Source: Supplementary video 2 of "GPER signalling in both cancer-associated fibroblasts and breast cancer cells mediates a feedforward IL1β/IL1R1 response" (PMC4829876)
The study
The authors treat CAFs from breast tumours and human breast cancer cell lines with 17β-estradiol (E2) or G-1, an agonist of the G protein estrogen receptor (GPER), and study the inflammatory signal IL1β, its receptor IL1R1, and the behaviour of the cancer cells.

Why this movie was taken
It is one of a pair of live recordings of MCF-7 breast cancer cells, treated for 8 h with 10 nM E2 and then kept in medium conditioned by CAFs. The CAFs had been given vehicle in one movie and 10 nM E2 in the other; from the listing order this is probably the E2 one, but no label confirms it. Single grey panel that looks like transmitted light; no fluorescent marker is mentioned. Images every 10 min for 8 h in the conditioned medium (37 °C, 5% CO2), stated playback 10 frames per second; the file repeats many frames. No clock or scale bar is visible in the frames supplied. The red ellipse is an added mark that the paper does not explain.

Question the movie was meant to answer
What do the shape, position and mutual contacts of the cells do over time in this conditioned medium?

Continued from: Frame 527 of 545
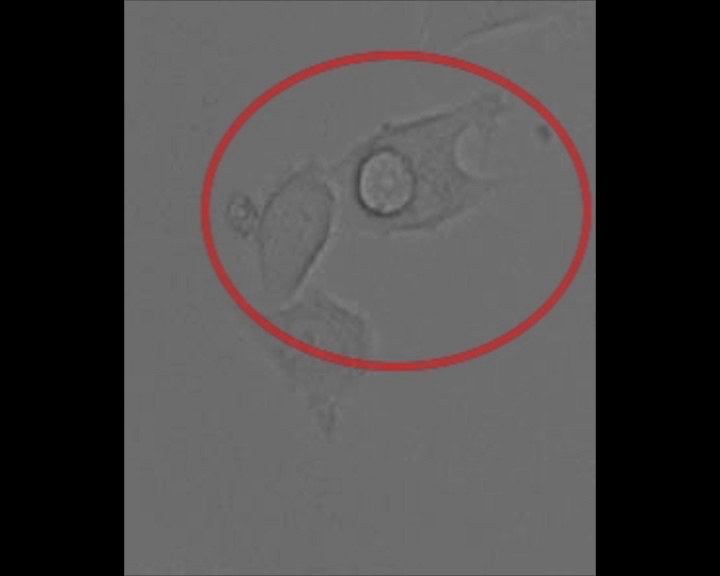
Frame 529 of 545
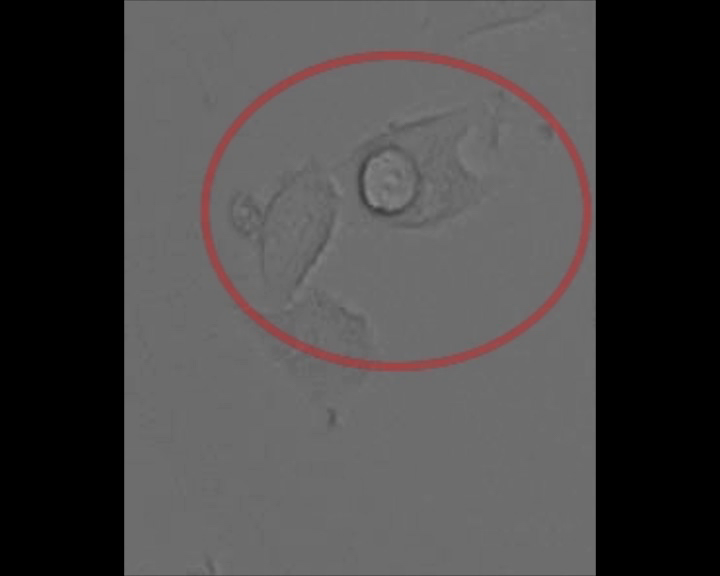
The flat cell mainly reorganises its far side while its body holds position, so it is still probing instead of settling into a stable shape. This is a real change between recordings, probably one 10-minute step. Its compact upper lobe gives way to thin, branching strands, one crossing the mouth of the concave margin, and the smooth arc becomes shallower and uneven. Renewed actin-driven spreading into the arc, or partial release of the adhesions that kept it taut, could explain this. The long arm tapers closer to the body, although its tip is faint.

The oval cell roughens the shoulder facing the flat cell, probably minor ruffling, but keeps its straight side and its place beside the lower cell; neither contact is resolved as a junction. The lower cell's far process is reduced to a short dark remnant, but its body blurs too, so retraction is uncertain. The sphere shows more internal detail, probably from focus, and remains undivided at 8 to 15 h, depending on the recording interval.

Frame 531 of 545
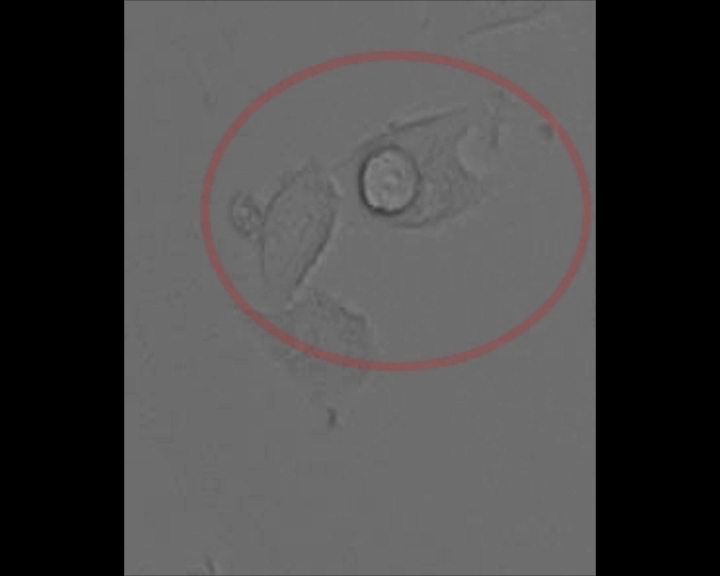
The three cells show no resolvable change over this interval. The flat cell keeps the thin branching strands on its far side, its shallower, uneven arc and its undivided sphere, while the oval cell keeps its roughened shoulder, its straight side toward the gap and its place against the lower cell. The lower cell still shows only the short dark remnant beyond its blurred body.

Even the fine texture inside the sphere and the small attached body matches, so these frames most likely repeat one 10-minute recording, and only the added ellipse fades. The match therefore cannot show that the flat cell's new strands are stable, or that its probing has paused. It also cannot settle whether the lower cell retracted its process or merely went out of focus. The cells remain a loose chain of close neighbours, with no junction resolved.

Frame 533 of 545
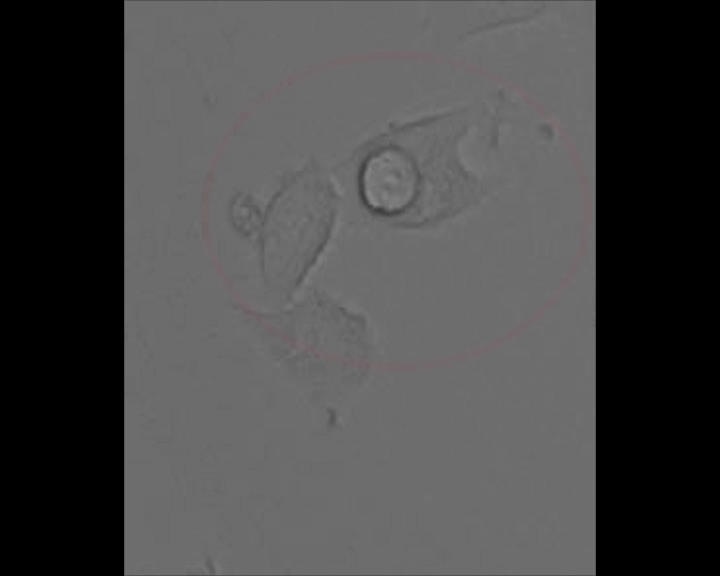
The three cells show no resolvable change. The flat cell keeps its branching strands, uneven arc and undivided sphere, and the oval cell keeps its roughened shoulder and straight side toward the gap. Their internal texture matches again, so this is most likely still the same 10-minute recording and says nothing about whether protrusion or contraction has paused.

With the added mark almost faded, the lower cell's margin is easier to follow: a faint, slightly concave edge runs from the oval cell's lower end out past its far side, toward the side carrying the small body. The lower cell therefore probably spreads as a thin sheet across the full width of the oval cell's foot, with the curved edge perhaps under tension between adhesions. This edge has been uncovered, not newly grown. It makes close apposition or slight overlap between these two cells more plausible, but a junction is still not resolved.

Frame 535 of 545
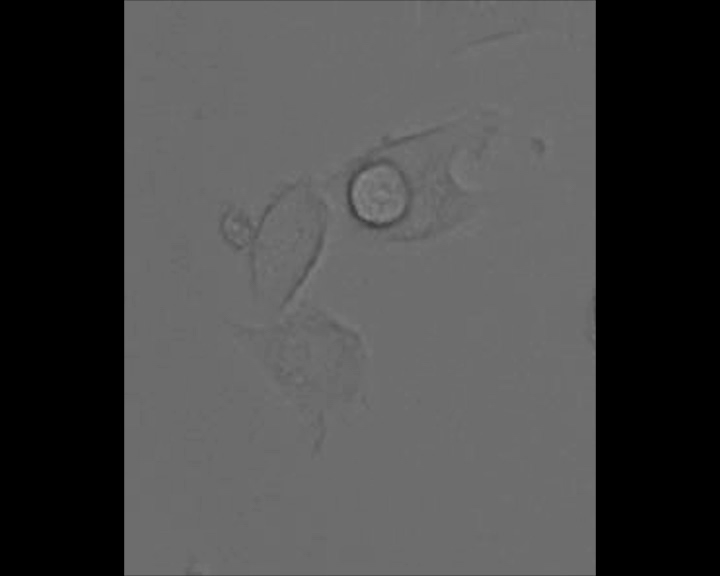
The lower cell shows its far process again, as a thin, crooked strand joining the body to a tip where only a short dark remnant had been. This is a new recording, so regrowth within about 10 minutes is possible. However, the remnant already marked that path and the cell's interior is also clearer, so the process probably persisted while partly out of focus. A second small point lies near its far corner, and its concave edge still runs past the oval cell's foot.

The oval cell rounds the side facing the gap into a smoother curve and loses the bright corner near the flat cell, perhaps by cortical contraction or withdrawal of a small ruffle. Neither contact resolves as a junction. The flat cell's branching strands fade and its arc looks rounder, which suggests withdrawal of probing edges, but its arm fades too, so focus may contribute. The cells' shared shift matches the speck's, so it is drift, and the sphere remains undivided at 8 to 15 h, depending on the recording interval.

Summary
MCF-7 cells move by extending actin-driven protrusions, gripping the substrate and contracting against those grips; E-cadherin adhesion normally holds neighbours together. None of these molecules is visible here, so I infer them from shape. The file holds 89 distinct recordings, about 15 h at the stated 10 min spacing, not 8 h, so I give frames instead of hours.

The oval and flat cells appear to touch at the start, then separate by frame 73 as the oval cell rounds its tapered end. By frame 145 the flat cell has opened a ragged front on its far side and moved off by about half a sphere diameter, while the oval cell has re-anchored as a diamond, where a fine strand to the lower cell had attached. The flat cell then sends an arm and a fan back across the gap, and from frame 265 the two margins meet along a shared line. The flat cell's sheet narrows to a wedge, with a long arm opposite. Between frames 379 and 451 most of this contact is lost and the arm shortens, yet the flat cell's body keeps approaching until about frame 490, then holds. At the end the three form a loose chain. No marked cell visibly divides.

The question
The movie answers partly. The cells reshape repeatedly, and one of them travels: relative to a speck on the substrate, the flat cell's sphere moves about 1.3 of its own diameters from frame 274 to the end, mainly toward the oval cell, which shifts much less. Contacts form and fail: the pair touch in frame 1, meet broadly by frame 289, keep a narrower contact in frame 361, and show a gap by frame 451. They are close again in frames 481 to 535. The oval and lower cells, joined at first only by the fine strand, end close together or slightly overlapping.

In the companion movie, presumably the vehicle one, four separate compact cells ruffle at their edges but keep their spacing to within about a tenth and build no lasting contact. That contrast agrees with more spreading and movement here. But it is one field each, with different starting spacing, no labels, and a replayed stretch in the companion. No mature junction is resolved, and neither movie can show that IL1β or IL1R1 caused the difference.

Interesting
The sphere stays with the flat cell, undivided and the same size within about 5 to 10%, throughout, which makes ordinary mitosis unlikely. It becomes slightly oval as the flat cell narrows, then round again. It could be a rounded cell lying on the sheet, a vacuole, or a cell engulfed by entosis, which occurs in 1.5–2% of cultured MCF-7 cells and leaves a round inner cell in a vacuole (PMC5624876). There the inner cell later shrinks; here it does not. I am confident it persists, but not of its identity. Confocal stacks with membrane, DNA and viability dyes would decide.

The flat cell loses its broad contact while its body advances toward the same neighbour. This could mean weak E-cadherin adhesion, or contraction that pulls the sheet in and the body forward as the far arm lets go. I am fairly sure of the approach, less so of true adhesion. Imaging tagged E-cadherin and actin, with and without low-dose blebbistatin, in both CAF media would separate these.

The flat cell's smooth concave arc lasts from about frame 451 nearly to the end, while processes beside it change. It could be a contractile actin cable between adhesions. I am moderately sure, since focus affects its edges. Labelled myosin II and paxillin, with laser cutting of the arc, would test for tension.

